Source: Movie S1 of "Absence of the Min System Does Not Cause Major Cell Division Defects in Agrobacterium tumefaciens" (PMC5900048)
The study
The authors delete the genes for the Min proteins (MinC, MinD, MinE), singly or together, in the rod-shaped bacterium A. tumefaciens, and compare cell shape, constriction sites, FtsZ position and chromosome segregation with the parent strain. In other bacteria such as E. coli, Min proteins help to position FtsZ, the protein that assembles the division machinery.

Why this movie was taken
It is the wild-type reference (strain C58, no min deletion) for similar movies of a minE deletion strain. Cells carry a plasmid that constitutively expresses FtsZ-GFP at a low level. Live cells grow on an ATGN minimal-medium agarose pad. Single panel: phase contrast (cells dark on grey) overlaid with FtsZ-GFP fluorescence (green). One image every 5 min, 126 frames, about 10.4 h in total, played at 10 frames per second. No clock or scale bar is visible in the frames seen.

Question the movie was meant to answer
Where is FtsZ-GFP in wild-type cells as they grow and divide, and how does its position relate to where the cells divide?

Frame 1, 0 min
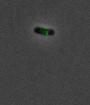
A single *Agrobacterium tumefaciens* rod has a division site marked, or being marked, in its middle third. FtsZ-GFP is strongest in a patch somewhat nearer one pole, with weaker signal spreading toward the other, and both poles are dark. Blocky compression cuts the signal off sharply, so I can't yet tell a tight ring from a looser cluster, or be sure of a constriction.

FtsZ is a tubulin-like GTPase. Its membrane-tethered filaments form the Z-ring, which recruits the enzymes that build the septal wall. In other work, *A. tumefaciens* elongates by adding wall at its new pole rather than along its sides. FtsZ stays at that growing pole early in the cycle, then moves to near midcell, where the new poles will form. If that holds here, this cell is probably past its early growth phase, and the offset could reflect unequal sister lengths, though one frame can't show which pole is new.

In *E. coli*, MinC, delivered by MinD and swept from midcell by MinE, blocks FtsZ assembly near the poles. This parent strain has all three Min proteins, so it sets the baseline for the minE deletion: does division happen where FtsZ gathers, and where does FtsZ go afterward?

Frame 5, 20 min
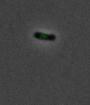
The cell is elongating slowly and has not divided. It is about 5% longer than at the start, a small gain, but one that builds over the last frames. The length doesn't reveal which pole, if either, is adding wall.

FtsZ-GFP stays enriched off-centre through the first 10 min, about 60% of the way along the rod, then looks weaker and more spread through the middle and longer part. This could mean a ring turning over or partly disassembling, but coarse colour compression of a dim reporter could give the same result, so I wouldn't call it FtsZ leaving the site. Likewise, the earlier dark pole nearest the patch was not reliably FtsZ-free, as signal extends toward it at 5 and 10 min.

The outline now hints at a shallow waist close to where FtsZ gathered, setting off a shorter, rounder end. If it deepens there, FtsZ will have marked an asymmetric division site before visible constriction.

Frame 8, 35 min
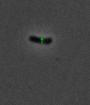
FtsZ has now condensed into a Z-ring, seen edge-on as a narrow FtsZ-GFP band spanning the cell's width. The signal gathers off-centre by 25 min, narrows to a line by 30 min and is brightest at 35 min, while both ends stay comparatively dark. In other bacteria, short treadmilling filaments gather and bundle into such a ring, so FtsZ already in the cell is probably being concentrated here rather than newly made.

The ring sits about 55% of the way along the rod, close to the earlier patch. The weak, spread signal at 20 min was therefore not a lasting loss of the site, though a brief loosening of the ring or poor rendering of dim signal could both explain it.

The cell has gained only a few percent in length and now bends slightly at the ring, perhaps because septal wall building has begun to weaken the joint. The waist has not clearly deepened, so the sharp ring precedes any definite constriction. A cut here would give slightly unequal sisters.

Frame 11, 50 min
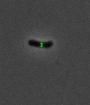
The Z-ring has stabilised and is probably directing wall building, but the cell has not begun to split visibly. FtsZ-GFP stays in one narrow band at about 54-55% of the cell's length throughout these 15 min. From 40 min it appears as two bright spots across the width, as expected for a hollow ring seen edge-on, where the line of sight passes through more FtsZ at the two sides. The spots do not clearly move together and no notch forms, so the ring is not measurably closing yet.

The cell lengthens by about 7%, faster than before, with both halves gaining a little. In other work, *A. tumefaciens* shifts wall synthesis from the growing pole to midcell once FtsZ is there. Growth on both sides of the ring would fit that shift, but polar growth isn't excluded.

The bend at the ring has become slightly stronger, possibly from uneven wall insertion around the circumference rather than the weakened joint I suggested.

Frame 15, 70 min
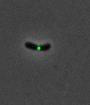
The Z-ring is now closing: the cell has moved from marking its division site to constricting there. The two FtsZ-GFP spots move together by 55 min, fuse into one short bar by 60 min and become a compact, brighter focus by 70 min. That is what a hollow ring would show as its diameter shrinks below what the microscope resolves, packing similar FtsZ into less space. Focus drift could blur the spots together, but it would probably dim them. In other bacteria, FtsZ guides septal wall enzymes, and their inward synthesis is thought to do much of the work.

The focus stays at about 54% of the cell's length while the cell lengthens by about 5%, so the site is holding its relative place. It ends slightly toward the convex side as the bend deepens, perhaps because the septum grows in faster from the concave side. The outline shows no clear notch, and the sisters remain joined.

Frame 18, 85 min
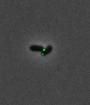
The cell has divided where the Z-ring closed, and each sister probably keeps some FtsZ at its new pole. The gentle bend becomes a sharp V within 5 min, then the sisters' ends slip past each other more slowly until, by 85 min, the shorter sister's new pole lies beyond its neighbour's. That sideways offset is hard to explain if the sisters were still joined end to end, so they have very likely separated, though they still touch. The abrupt kink suggests that the last wall connection gave way mechanically, releasing stress from growth.

The single FtsZ-GFP focus becomes two by 75 min, and these move apart with the two new ends. They are therefore unlikely to be two sides of a reopened ring. The focus at the longer sister's end is brighter, perhaps from unequal inheritance or the overlap of the cells. In other work, FtsZ lingers at these poles as they begin to grow, but pole growth isn't visible yet.

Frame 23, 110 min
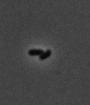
The new poles are losing their concentrated FtsZ, so the remnant of the division ring is probably coming apart in both sisters. The longer sister keeps a bright FtsZ-GFP focus at its new pole through 95 min, while the shorter sister's weaker focus is already fading. Only faint traces remain near the two new ends at 100-105 min, and none is visible at 110 min. FtsZ doesn't visibly re-form at the old poles or mid-cell.

Disassembling filaments would release subunits into the cytoplasm, where this dim reporter could fall below detection. Degradation could add to the loss; in *Caulobacter*, ClpXP protease removes FtsZ around division. Bleaching or focus drift could also dim the foci, and compression probably exaggerates the final disappearance, so the cells needn't be free of FtsZ.

The sisters elongate little and stay in contact, but their outlines are now more distinct and their new ends lie side by side, strengthening the case for completed separation. Pole growth remains unresolved.

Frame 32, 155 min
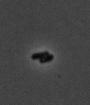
The separated sisters have resumed elongating, with growth probably directed to their new poles. Each cell lengthens, yet the distance between the two old poles hardly changes, while the new ends extend past each other and the overlap roughly doubles. That is what growth at the new poles would produce in cells held side by side. The shorter sister also swings toward parallel with its neighbour, mostly by 130 min, so sliding and rotation contribute and the pattern supports polar growth without proving it.

FtsZ-GFP becomes detectable again: faint near the overlapping ends at 125-130 min, then as one focus at 135-150 min, roughly midway along the shorter sister and on the side facing its neighbour. It keeps its place for about 15 min without spreading into a band, dims by 150 min and gives way at 155 min to weak spots, one nearer the new pole. FtsZ may have gathered there only briefly; in other work, *A. tumefaciens* FtsZ foci migrate and merge within minutes (PMC13170164). Light from the seam between the cells could add to these spots. No stable Z-ring or constriction has formed.

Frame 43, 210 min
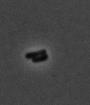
The sisters are still mainly in their elongation phase, and the pattern again favours growth at the new poles. Both lengthen gradually, the longer sister by roughly a fifth and the shorter somewhat less, while their old poles stay almost the same distance apart. The longer sister's new pole now nearly reaches its neighbour's old pole, and the overlap grows by about half. Sliding could contribute, but would not lengthen the cells.

One brief sign of a new division site appears: at 205 min a thin pale line crosses the longer sister about 60% of the way from its old pole, and it is gone at 210 min. It could be an early Z-ring whose FtsZ-GFP is too dim to be shown in colour, but a single frame doesn't establish it. Otherwise no FtsZ-GFP concentration is detectable at a pole or midcell, so FtsZ is probably dispersed, or in assemblies too dim for this low-level reporter. The growing-pole FtsZ described in other work (PMC8416486) is neither confirmed nor excluded. A pale seam persists between the cells, so the weak spots at 155 min may have been transmitted light rather than FtsZ reassembling. Neither sister shows a constriction.

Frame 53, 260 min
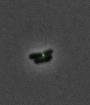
The longer sister has assembled a new Z-ring and is now constricting, roughly 180 min after the mother constricted. A thin line crosses this cell faintly at 215-220 min, at the place marked at 205 min, is lost at 225-230 min, returns clearly at 235 min and becomes a compact, brighter focus from 245 min, with unmistakable FtsZ-GFP colour by 255-260 min. This repeats the mother's sequence of a band across the width followed by a focus, as expected for a closing ring. The gaps probably reflect a ring near the detection limit, though a loose early ring could also come and go. The site again precedes visible constriction, lying about 60% of the way from the old pole, so the new-pole daughter should be shorter.

From 245 min the cell bends at the focus, a notch appears on its outer edge by 250 min, and the new-pole half swings away from the neighbour. Light through the notch may add to the focus, but the earlier line argues that FtsZ was already there. Separation isn't yet clear.

The shorter sister also elongates but shows no convincing ring, perhaps because it started smaller or is earlier in its cell cycle.

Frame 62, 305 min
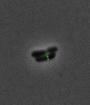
The longer sister has very likely divided, and the shorter one is now building its own Z-ring, at least half an hour later. By 270 min the longer sister's FtsZ-GFP focus is gone and a pale gap separates its halves, which stay out of line. The new-pole daughter is the shorter, as the ring's position predicted. FtsZ at the two new ends was probably dispersed faster than after the first division, though a dim signal could be missed.

In the shorter sister, a thin line crosses the cell from 265 min, keeps its place in every later frame and carries clear FtsZ-GFP signal by 285 min. Its persistence argues for a real ring, although light through the neighbour's new gap or a thinning septum may contribute. It lies about 40% of the way from the old pole, so here the old-pole daughter should be shorter, the reverse of its sister. By 305 min a brighter spot appears on the line, but that single frame doesn't establish closure. Diffuse signal beside it could be FtsZ in either cell.

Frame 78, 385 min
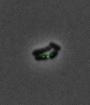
The shorter sister has closed its Z-ring and very likely divided there, about 90 min after its sibling. Its FtsZ-GFP shortens from a bar at 310 min to a compact focus by 320 min, which supports the closure I couldn't establish at 305 min. The focus stays bright at the joint through 355 min. At 360 min both its colour and its brightness are gone, and a pale gap parts two cells that meet at an angle. Loss at the moment a gap opens fits release of FtsZ as the septum completes, although a focus or exposure change in one frame could also hide it. The old-pole daughter appears somewhat shorter, as the ring predicted.

FtsZ-GFP is then seen inside the new-pole daughter: at 365-370 min a focus lies roughly half a cell width or more back from its new end, with the gap beyond it, and at 385 min two spots lie there and at the end itself. This fits FtsZ carried to, or regathering at, a new growing pole, where *A. tumefaciens* FtsZ is known to localize in non-dividing cells (PMC8416486); light between the cells may contribute. Neither spot is a ring.

The longer sister's daughters elongate, and its new-pole daughter pivots by roughly 40°, confirming separation. Growth against neighbours probably drives this turning and opens the central space.

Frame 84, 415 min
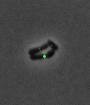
The new-pole daughter of the shorter sister still has FtsZ-GFP concentrated at its new end, which fits FtsZ held at, or returning to, a new growing pole. The signal caps this end at 390 min and lies within it at 400 min, with the pale gap visible between it and the old-pole daughter. In the other frames one bright focus sits on the junction, strongest at 405-415 min, and there resolution alone cannot assign it to one cell. The inner spot at 385 min does not become a midcell ring. Light through the gap probably whitens the focus. It persists well beyond 360 min, longer than the foci after the first division; a thin remaining septal link is possible, but a gap with signal on one side of it argues for polar FtsZ.

In the longer sister's old-pole daughter, a faint FtsZ-GFP mark appears near midcell at 410 min and remains at 415 min. A new Z-ring may be starting, about 145 min after that cell's birth, much like the previous cycle, though compression could produce so weak a mark. The cells elongate only slightly.

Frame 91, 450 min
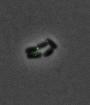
The longer sister's old-pole daughter has completed a Z-ring cycle and very likely divided near its middle. The faint mark at 410-415 min was therefore a real ring: FtsZ-GFP strengthens there through 425-430 min and becomes a compact focus by 440-445 min, as expected for closure. At 450 min a pale break separates the halves, which slip out of line within 5 min. As in the first division, the last wall link probably broke suddenly. The dimmer focus remains at the junction, perhaps as remnant FtsZ with some transmitted light. Separation comes roughly 180 min after this cell's birth, close to the previous cycle.

In the neighbouring pair, the shorter sister's daughters lose the FtsZ-GFP at their facing ends between 430 and 445 min as the gap between them widens. Because a gap was already visible while the signal lay on the new-pole daughter's side, this is more likely polar FtsZ dispersing, with the two cells growing or being pushed apart, than the final cut of a septum. A thin link lasting until now isn't excluded, so the exact time of separation stays uncertain. The pivoted new-pole daughter shows no convincing ring.

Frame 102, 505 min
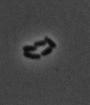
The cells are between divisions, growing and pushing one another apart, and the latest separation is now firmer. The new poles of the longer sister's old-pole descendants move further out of line, and by 480-505 min one end is tucked just beneath the other. Two ends still joined by a septum would be unlikely to slide like this.

The shorter sister's new-pole daughter grows most, by nearly a fifth. It tilts by almost 20° away from the cell above it, widening the space between them, probably because growth in a closed chain of touching cells turns into rotation. The pivoted cell and its nearest neighbour each gain a little over a tenth, while the shorter sister's old-pole daughter barely lengthens. The frames can't show which pole is growing.

No FtsZ-GFP concentration is visible from 455 min, either as colour or as a bright spot. The foci went one after the other, first the shorter sister's pair and then the latest division site, so dispersal after division is a reasonable reading, as in the first division. The reporter is dim, so weak rings or polar FtsZ can't be ruled out, including in the pivoted new-pole daughter, undivided about 235 min after birth and already later than its sibling.

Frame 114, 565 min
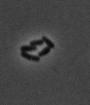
The shorter sister's new-pole daughter may be assembling a Z-ring. It lengthens by roughly 10-15%, then at 565 min a thin pale line crosses it, about 60% of the way from its older pole. The line carries no FtsZ-GFP colour, but similar pale lines in the longer sister came before a clear FtsZ-GFP focus at the same site, so it could be the reporter shown too dimly for colour. A septum or a chance compression mark could look the same, and one frame doesn't establish any of these. No other FtsZ-GFP concentration is visible.

The longer sister's two old-pole descendants also elongate, by about 15%. Their outer, older poles stay almost the same distance apart while their newest ends slide further past each other. As after the first division, this favours growth at the new poles, though sliding contributes. The shorter sister's old-pole daughter grows least, by about 5%. The pivoted new-pole daughter gains about a tenth and shows no constriction almost 300 min after birth, so cycle lengths vary even in this wild-type family.

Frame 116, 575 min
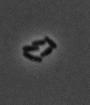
The shorter sister's new-pole daughter has not separated, and may still be at an early ring stage. The pale line across it at 565 min is gone at 570 min and the cell looks continuous again. At 575 min only a small pale spot remains on its outer, convex edge, slightly past the middle and close to where the line lay. A completed septum or gap should not heal within 5 min, which argues against a septum and for weak signal.

The line could have been FtsZ-GFP from a Z-ring shown without its colour, with the edge spot a remnant of that signal or the start of a notch. Focus changes or compression could also explain such brief marks. The recurrence near one site, where the cell is gently bent, makes a division site there plausible but unproven.

The other cells do not measurably grow or constrict in these 10 min, a short interval for cycles lasting around 160 min or more.

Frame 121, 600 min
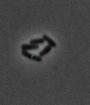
The shorter sister's new-pole daughter now has a Z-ring, and no constriction is visible yet. FtsZ-GFP crosses the cell as a faint line at 580 min, appears mainly as a spot on the concave edge at 585-590 min, and spans the width clearly at 595 min. At 600 min a paler, uncoloured mark reaches across from that edge, about 55-60% of the way from the older pole. This is the site marked at 565 min, which strengthens the reading of that line as a ring shown without its colour. The flickering probably reflects weak signal and compression rather than repeated disassembly.

The mark is often strongest on the concave side, perhaps because FtsZ is unevenly distributed around the ring, but light at that edge could add to it. The band still spans the width and the halves stay aligned, so neither closure nor separation is shown. FtsZ has again gathered near midcell before visible division. The other cells show no convincing ring and little growth.

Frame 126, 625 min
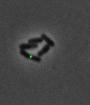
The shorter sister's new-pole daughter is now closing its Z-ring but hasn't visibly separated. FtsZ-GFP is clearly coloured from 605 min as a line across the cell, shortens and brightens by 615 min, and is a compact focus at 620-625 min. This is the mother's closing sequence, about 40-55 min after the first marks here. The site has held at about 55-60% of the way from the older pole since 565 min, so the missing colour was most likely a display failure, not repeated loss of FtsZ from the site. The brightening as the line shortens fits the same ring packed into a smaller circumference.

The other four cells show no convincing ring and little growth. As the movie ends, all four completed divisions have occurred where FtsZ had gathered beforehand, near midcell but often off-centre, and no ring formed at a pole. This wild-type baseline fits Min-guided placement but cannot by itself show that Min is responsible.

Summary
An *A. tumefaciens* rod elongates, gathers FtsZ into a ring near midcell, closes the ring as septal wall is built, and splits there. In the founder, FtsZ-GFP was concentrated off-centre at 0 min, formed a narrow band by 35 min, contracted to a focus at 55-70 min, and the sisters separated at about 75-85 min. FtsZ remained briefly at both new poles, then faded by 110 min. The sisters elongated side by side in a pattern that favours new-pole growth. The longer one showed the first traces of a ring at 205-220 min and divided near 270 min. The shorter one had a line from 265 min with clear FtsZ-GFP by 285 min; it very likely divided about 360 min, when its focus vanished and a gap appeared, although a thin link cannot be excluded until 445 min. The longer sister's old-pole daughter divided near 450 min. At 625 min, the shorter sister's new-pole daughter was closing a fifth ring, leaving five cells. In other bacteria, FtsZ guides septal wall enzymes; these were not imaged here.

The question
The movie answers the descriptive question fairly clearly. FtsZ-GFP gathers as one band in the middle region, about 40-60% of the way along the cell, becomes a focus, and marks the site before visible division. This preceded all four completed divisions; frames at 35-85, 205-270, 265-360 and 410-450 min show it, and 580-625 min shows the fifth ring closing. FtsZ then appears at new poles, most clearly at 75-95 min and in the shorter sister's new-pole daughter from 365 min, before becoming undetectable. No polar ring was seen. The answer is only partial for FtsZ between divisions, because the reporter is dim and early rings can show as pale lines without colour, as at 205-240 and 565-600 min. One family without a mutant cannot show that Min sets this position.

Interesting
1. One cell delays division. The longer sister's new-pole daughter shows no convincing ring about 355 min after birth, whereas its sibling divided after about 180 min. It was the smallest newborn of its generation and ends at only about 70-80% of the length at which its relatives showed rings, so it may simply not have grown long enough; slow growth or pole age could contribute. The delay is fairly certain, the cause is not; tracking many families with a replication marker would test it.

2. The sisters place rings differently. The longer sister's ring lay about 60% of the way from its old pole, the shorter sister's about 40%. FtsZ may follow chromosome or growth-zone position rather than a fixed distance from the old pole. My confidence is moderate, as touching cells blur the ends. Imaging FtsZ with labelled chromosomes and new wall would test this.

3. Final separation looks abrupt. The founder kinks within 5 min and its daughters slide past each other; a later pair also slips quickly. A last wall link may snap under growth stress. The movement is clear, the mechanism a guess; faster imaging with wall dyes, or in wall-hydrolase mutants, would test it.

